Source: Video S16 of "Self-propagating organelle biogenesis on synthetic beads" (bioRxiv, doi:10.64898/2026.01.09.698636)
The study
The authors inject 1 µm synthetic beads, coated with nanobodies that capture one chosen tagged centrosome protein, into living early Drosophila embryos. They ask what each captured protein lets a bead do in the shared cytoplasm, where the embryo's own centrosomes and nuclei are cycling.

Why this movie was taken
It compares two versions of the centriole protein Asl, which normally recruits the kinase Plk4. Anti-ALFA-nanobody beads were injected with mRNA for ALFA-tagged Asl: wild type (left panel, Asl-WT-ALFA) or a mutant lacking the Plk4-binding region (right panel, Asl-ΔPlk4-ALFA). Magenta is Jupiter-mCherry, marking microtubules; green is Sas-6-NeonGreen, a centriole marker also carried by the embryo's own centrioles. The ALFA tag is not fluorescent. The clock (min:s) runs from 00:00 to 17:30 in 36 frames, about 30 s apart; 00:00 is about 30-60 min after injection. Scale bars 2 µm.

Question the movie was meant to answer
How do microtubules and the centriole marker behave at and around the beads over time, and does this differ between the two forms of Asl?

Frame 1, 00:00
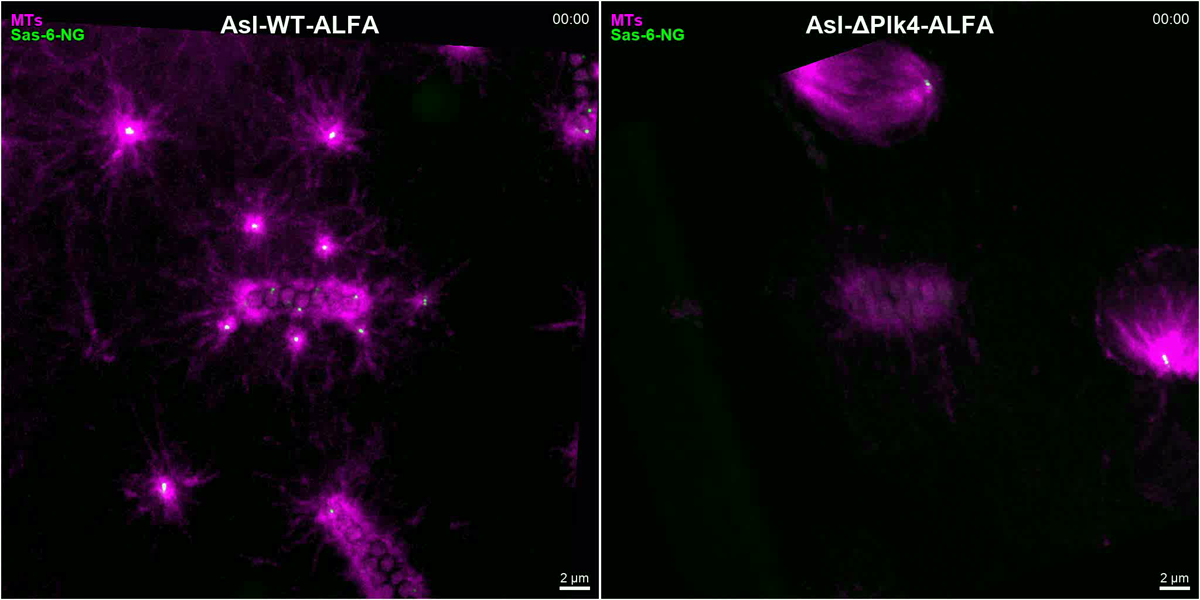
This early Drosophila embryo is a syncytium, so nuclei, centrosomes and beads share one cytoplasm. Normally, Asl on a mother centriole recruits Plk4, and Plk4 then promotes assembly of a single Sas-6/Ana2 cartwheel, the seed of a daughter centriole. Asl also helps centrioles recruit the pericentriolar material that nucleates microtubules. Putting Asl on a bead asks whether it can start either activity without a centriole, and the mutant tests which of them needs Plk4 binding.

With Asl-WT, the row of beads is already wrapped in microtubules, with discrete Sas-6 foci on or beside it. Several small asters, each with a Sas-6 focus, lie within a few micrometres. These may be new centrioles that formed at the beads and left, but one frame cannot exclude the embryo's own centrioles, which probably account for some of the larger, more distant asters.

With Asl-ΔPlk4, the beads still hold a diffuse microtubule halo with a few fibres, so some microtubule organisation seems to survive, but I see no distinct Sas-6 focus there. The nearby spindle-like arrays do carry Sas-6 at their poles, so the marker works in this embryo. The two embryos may be at different cell-cycle stages, so microtubule amounts are not yet comparable.

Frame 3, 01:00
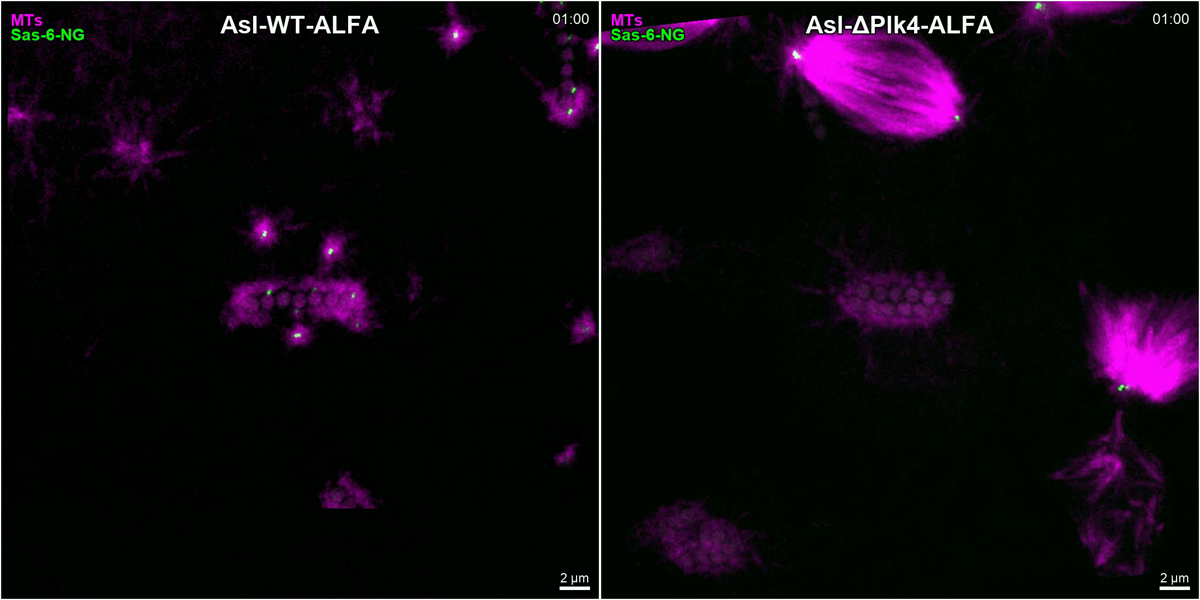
Both embryos' microtubules are reorganising, probably under cell-cycle control. With Asl-ΔPlk4, the neighbouring nuclei progress through mitosis: one array becomes a dense bipolar spindle with Sas-6 at both poles, and the other fills from a fan inside a nuclear outline into a thick half-spindle, suggesting prometaphase moving towards metaphase. Over the same minute the mutant beads' long fibres fade, leaving a compact halo. A second cluster now in view also has a halo. Neither shows a distinct Sas-6 focus, though native poles carry bright ones.

With Asl-WT, microtubules around the beads and nearby small asters shorten to tight clouds. Mitotic entry could explain this, since mitosis generally makes microtubules more dynamic, but no spindle confirms the stage. Sas-6 foci persist on the bead row and in three nearby asters. Other asters lose their foci or fade, perhaps by leaving the focal plane, so I would not call that disassembly. No focus is seen detaching from a bead, so the small asters' origin remains unproven.

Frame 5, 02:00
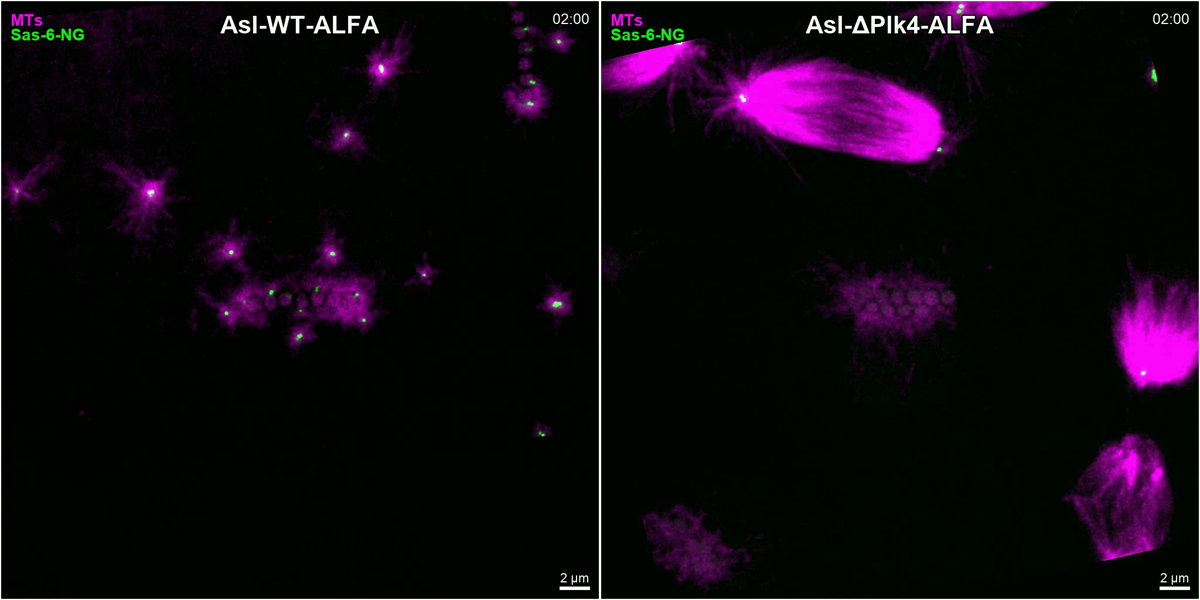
The Asl-ΔPlk4 embryo's spindles are at different mitotic steps. The most advanced spindle lengthens and broadens, its midzone thins and one pole extends longer astral fibres, probably marking anaphase onset. A nearby nuclear region fills with thicker microtubule bundles, as expected in prometaphase. The mutant beads keep a weak halo that loosens slightly and regains fine fibres, but still show no distinct Sas-6 focus, although this cytoplasm supports native spindle poles.

In the Asl-WT embryo, small asters near the beads grow short radial fibres, while distant asters become focused around Sas-6. Foci sit at both ends of the bead row, and a second bead chain also carries several, so Sas-6 is not peculiar to one cluster. More foci are visible overall, but many reappear together within 30 s, including on distant asters. That is too fast for new centriole assembly, so movement into focus probably contributes. This supports the earlier caution that lost foci were not disassembly. Release from a bead remains unseen.

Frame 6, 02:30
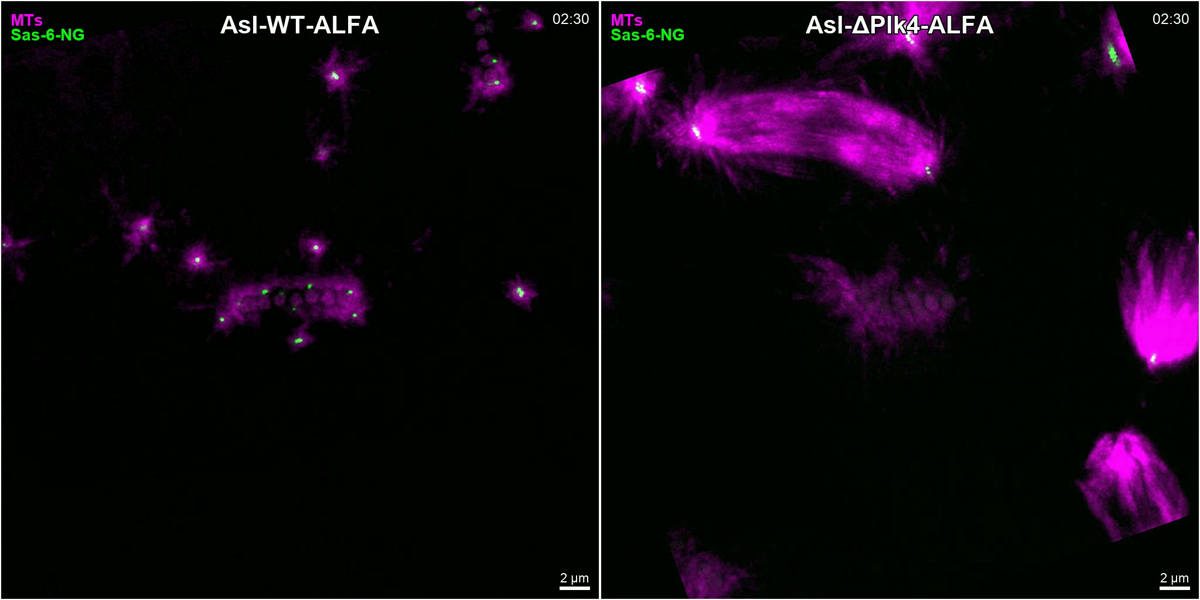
The most advanced spindle in the Asl-ΔPlk4 embryo is elongating, in keeping with the anaphase reading: its poles move roughly 2 µm further apart, the spindle bows, and its once dense half-spindles become looser arrays. This probably combines depolymerisation of chromosome-linked fibres with anaphase B sliding. Sas-6 at one pole now resolves into two dots, compatible with centriole separation, although tilt into focus could also reveal them. The neighbouring poles carry several Sas-6 spots, but movement during imaging could multiply these.

The mutant beads' microtubules loosen into a one-sided plume of longer fibres, as expected if astral microtubules grow when mitotic kinase activity falls. Still no distinct Sas-6 focus appears there.

In the Asl-WT embryo, asters shorten again while the bead row keeps a compact halo with about six Sas-6 foci. Several nearby asters shift in the same direction as distant ones, suggesting cytoplasmic flow rather than release from beads. One small aster remains linked to the row by a thin microtubule strand.

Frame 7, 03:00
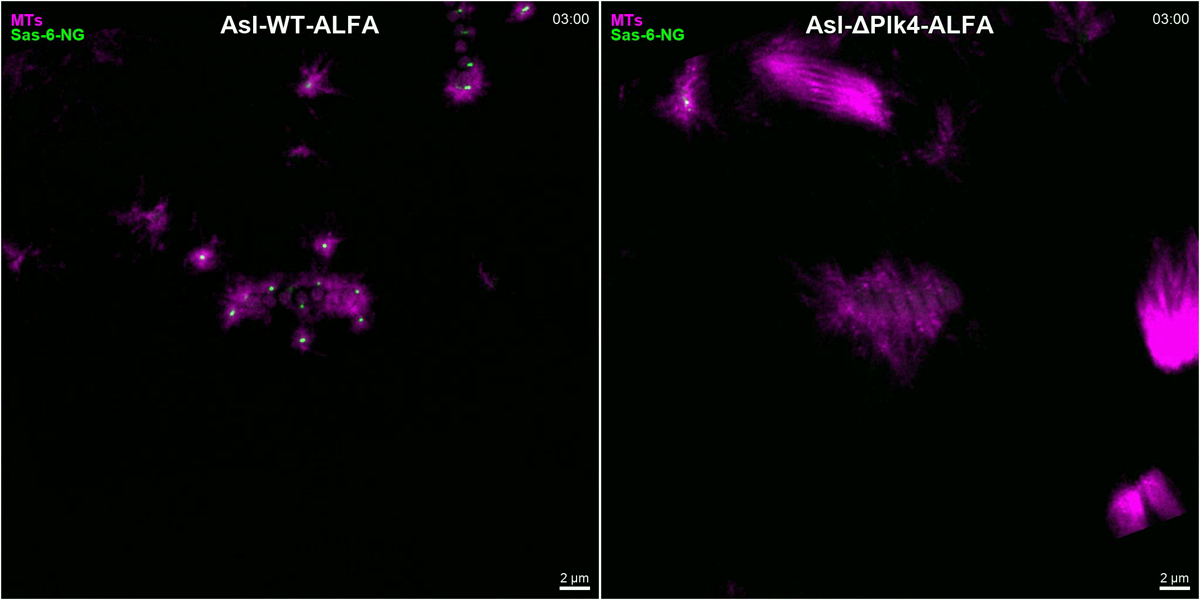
The most advanced spindle in the Asl-ΔPlk4 embryo is probably passing from anaphase into telophase. Its central spindle condenses into parallel bundles, now separated by dark gaps from an aster beyond each end. Reforming daughter nuclei would fit those gaps, though chromosomes are unlabelled and tilt may contribute. Sas-6 remains visible in one aster but not the other, probably through focus. A lower array now shows two dense microtubule blocks divided by a narrow gap, which could be aligned chromosomes or a midzone.

The mutant beads' plume spreads around most of the cluster, with longer, denser fibres. Its growth alongside spindle elongation strengthens the idea that falling mitotic kinase activity favours these microtubules. Fine speckles appear, but no distinct Sas-6 focus.

In the Asl-WT embryo, microtubules gather more thickly towards both ends of the bead row, where Sas-6 foci persist. Several distant asters loosen and lose visible foci, again possibly through focus. The strand to the small aster disappears without the aster moving away, so this is not evidence of release.

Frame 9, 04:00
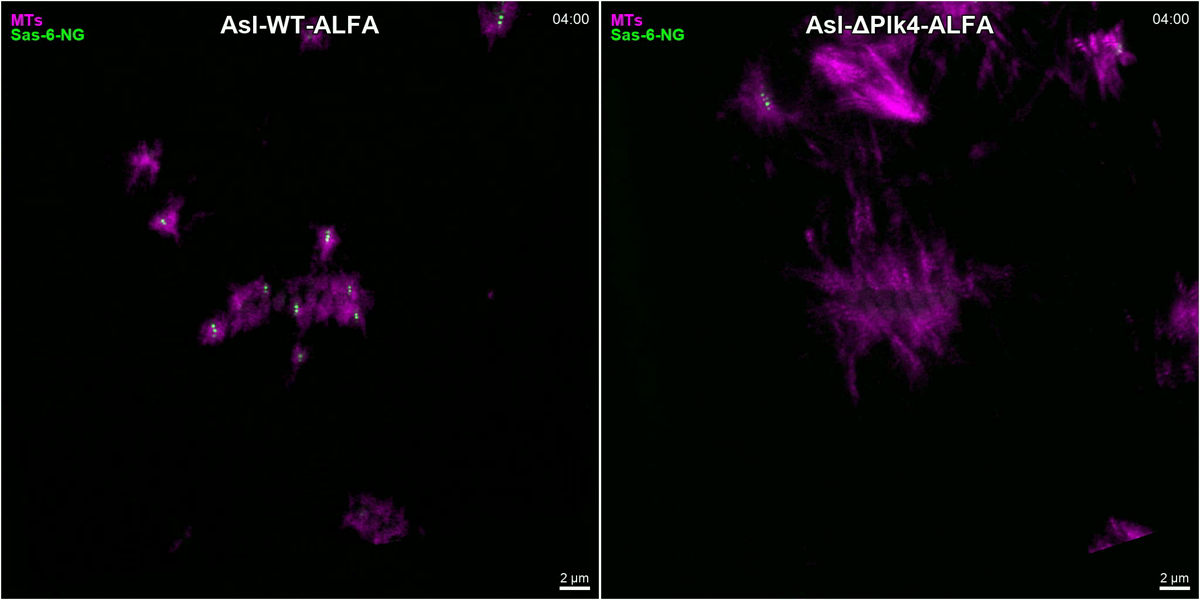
In the Asl-WT embryo, the Sas-6 focus at one end of the bead row moves about 1.5 µm outward, carrying its own small microtubule cloud, while the opposite end hardly moves. This is the best candidate so far for a centriole-like body leaving a bead, perhaps drawn by motors acting on its microtubules. It remains joined to the row's halo, so bending of the row is not excluded. Two asters further off drift together, again suggesting flow. A newly visible halo, probably around another bead cluster, has no clear Sas-6 focus, so not every cluster shows one in focus.

In the Asl-ΔPlk4 embryo, the telophase-like central spindle thins and splays, and another dense spindle fades to loose fibres, probably reflecting mitotic exit plus drift. The mutant beads respond with longer bundles radiating in several directions, some towards the spindle remnant, further evidence that microtubule organisation survives without Plk4 binding. Still no distinct Sas-6 focus marks them, although neighbouring asters carry rows of dots, possibly single centrioles blurred by movement.

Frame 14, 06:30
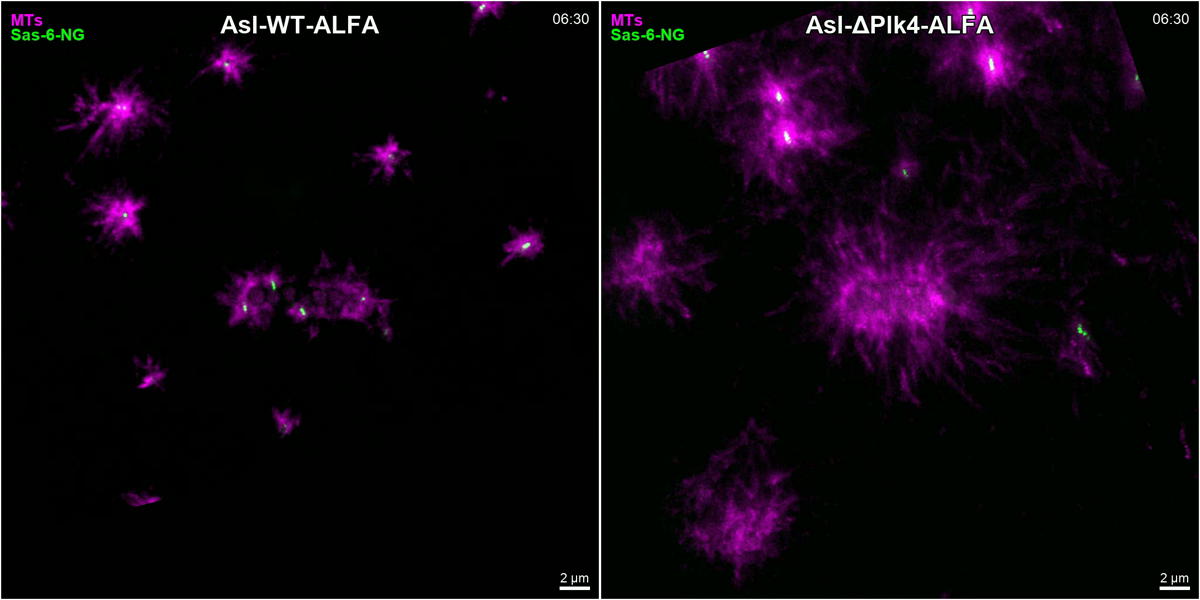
In the Asl-WT embryo, the Sas-6-containing body suspected of leaving the bead row now separates. It still touches the row's halo at 04:30, shows a clear gap by 05:00, and ends several micrometres away with its own small aster, which supports release of a centriole-like body, though its assembly on the bead was not seen. A second body starts to leave the opposite end: a focus inside the halo at 04:30 sits at its edge by 05:30 and protrudes on a thin tuft by 06:00, still tethered at 06:30. Two small asters beside the row also move away in different directions, one trailing a microtubule strand, so uniform flow cannot explain this; motor pulling or aster repulsion might. Four Sas-6 foci remain on the row. Free asters grow over the same minutes as the mutant embryo leaves mitosis, so release may coincide with mitotic exit here too, though no spindle confirms the stage.

In the Asl-ΔPlk4 embryo, spindle remnants disassemble and a pair of Sas-6-marked centrosomes separates from under 1 to nearly 3 µm while building brighter asters. The mutant beads form a large radial array without a distinct Sas-6 focus, and two other probable bead clusters look similar. A single Sas-6 body between the spindle remnant and the beads lies near where that spindle's pole had been, so it is probably a native centriole.

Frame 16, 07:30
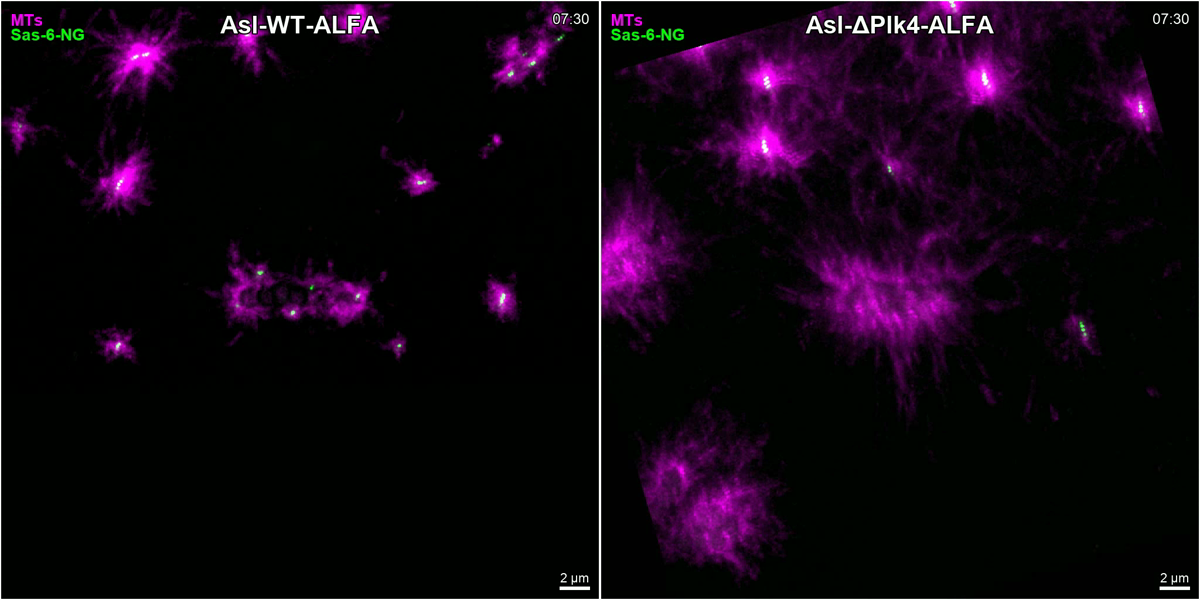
In the Asl-WT embryo, the second Sas-6 body completes its departure from the end of the bead row. Its tuft is still tethered at 06:30, and by 07:30 it is a separate small aster about 4 µm from the nearest row focus. It nearly vanishes at 07:00, when free asters also dim, so focus probably explains the gap, but its track is less secure than that of the first release. The row still holds four or five foci, several at local microtubule concentrations, suggesting attached bodies can already organise microtubules. One of these is faint or absent just before, so rotation or focus could explain it.

A large free aster away from the beads now carries two Sas-6 bodies, barely resolved at 06:30 and about 0.8 µm apart at 07:30. This probably marks separation of a centriole pair, as happens in these embryos at the end of mitosis or start of S phase (PMC8767211), in either a native centrosome or an earlier bead product.

In the Asl-ΔPlk4 embryo, the centrosome pair separates further, from nearly 3 to just over 4 µm, probably as motors and growing microtubules push the asters apart around a new nucleus. The mutant beads' long radial fibres shorten, then reorganise into denser, more aligned bundles, again without a distinct Sas-6 focus. A lower bead array resolves into two centres. Short rows of Sas-6 dots on other asters are probably movement during imaging.

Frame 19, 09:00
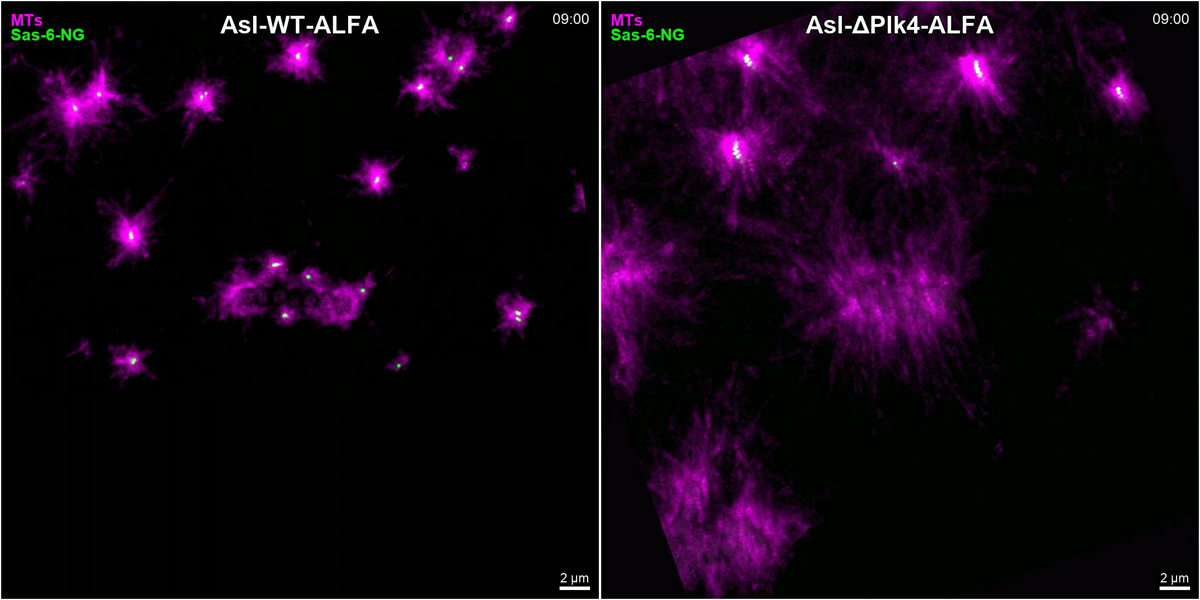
In the Asl-WT embryo, a free aster divides its Sas-6 bodies into two. The pair moves from about 0.8 to 2 µm apart and each becomes the centre of its own radial array, as expected when paired centrioles separate; whether it is native or bead-derived cannot be told. Several other free asters grow longer fibres, consistent with interphase.

The bead-associated Sas-6 bodies increasingly act as individual microtubule organisers while still attached. One focus on the row's flank shifts outward and protrudes with a dense cloud, but stays joined to the halo. Another is lost at 08:30 and is back by 09:00 at the edge with its own cloud; rotation or focus could explain that, so it need not be new assembly. No further release occurs. The body that left the row most recently fades and returns about 5 µm away, showing that such dropouts need not mean disassembly.

In the Asl-ΔPlk4 embryo, the centrosome pair separates from just over 4 to 6 µm, consistent with continued migration around a nucleus. The mutant beads' dense bundles spread slightly into a broader array, still without a distinct Sas-6 focus. Extensive microtubule growth therefore does not require detectable Sas-6 foci on these beads. The small native body facing the beads keeps its Sas-6; a more distant one dims while its aster persists, probably through focus.

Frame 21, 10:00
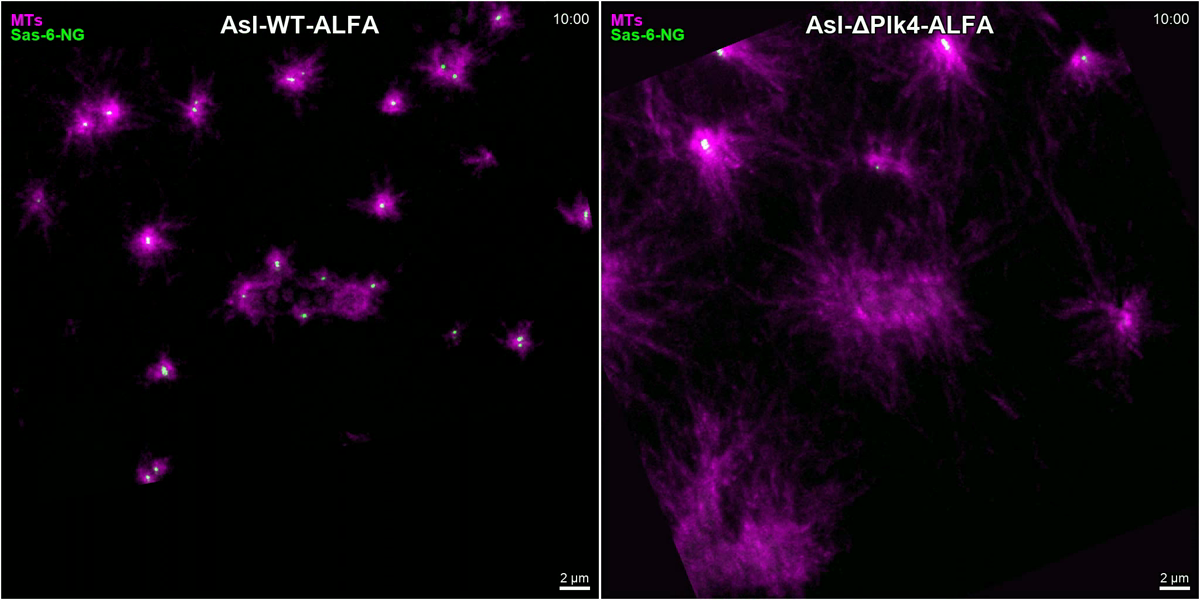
In the Asl-WT embryo, the beads keep most of their Sas-6 bodies attached, and these still act as local microtubule organisers. The flank body carries a discrete tuft but remains joined to the row's halo, so no new release occurs. A focus reappears at one end of the row by 09:30 and persists at 10:00 amid concentrated microtubules, probably by rotation into focus. The row and nearby asters drift broadly together, so their displacement is not evidence of release. Several free asters keep two Sas-6 dots through successive frames, and the recently divided aster holds its two bodies about 2 µm apart, making centriole pairs more likely there than movement blur. Its fibres and the row's halo begin to shrink at 10:00.

In the Asl-ΔPlk4 embryo, the centrosome pair holds at about 6 µm, suggesting that separation is levelling off. A dark, rounded nucleus comes into view between the mutant beads and the small Sas-6-marked aster, whose microtubules cap its far side. The bead array becomes lopsided: it thins on the side facing the nucleus and keeps long fibres on the other, perhaps because the nucleus excludes microtubules or moves into the plane. A neighbouring aster to the side enlarges about four-fold, so this is not a general loss of microtubules. The beads still show no distinct Sas-6 focus.

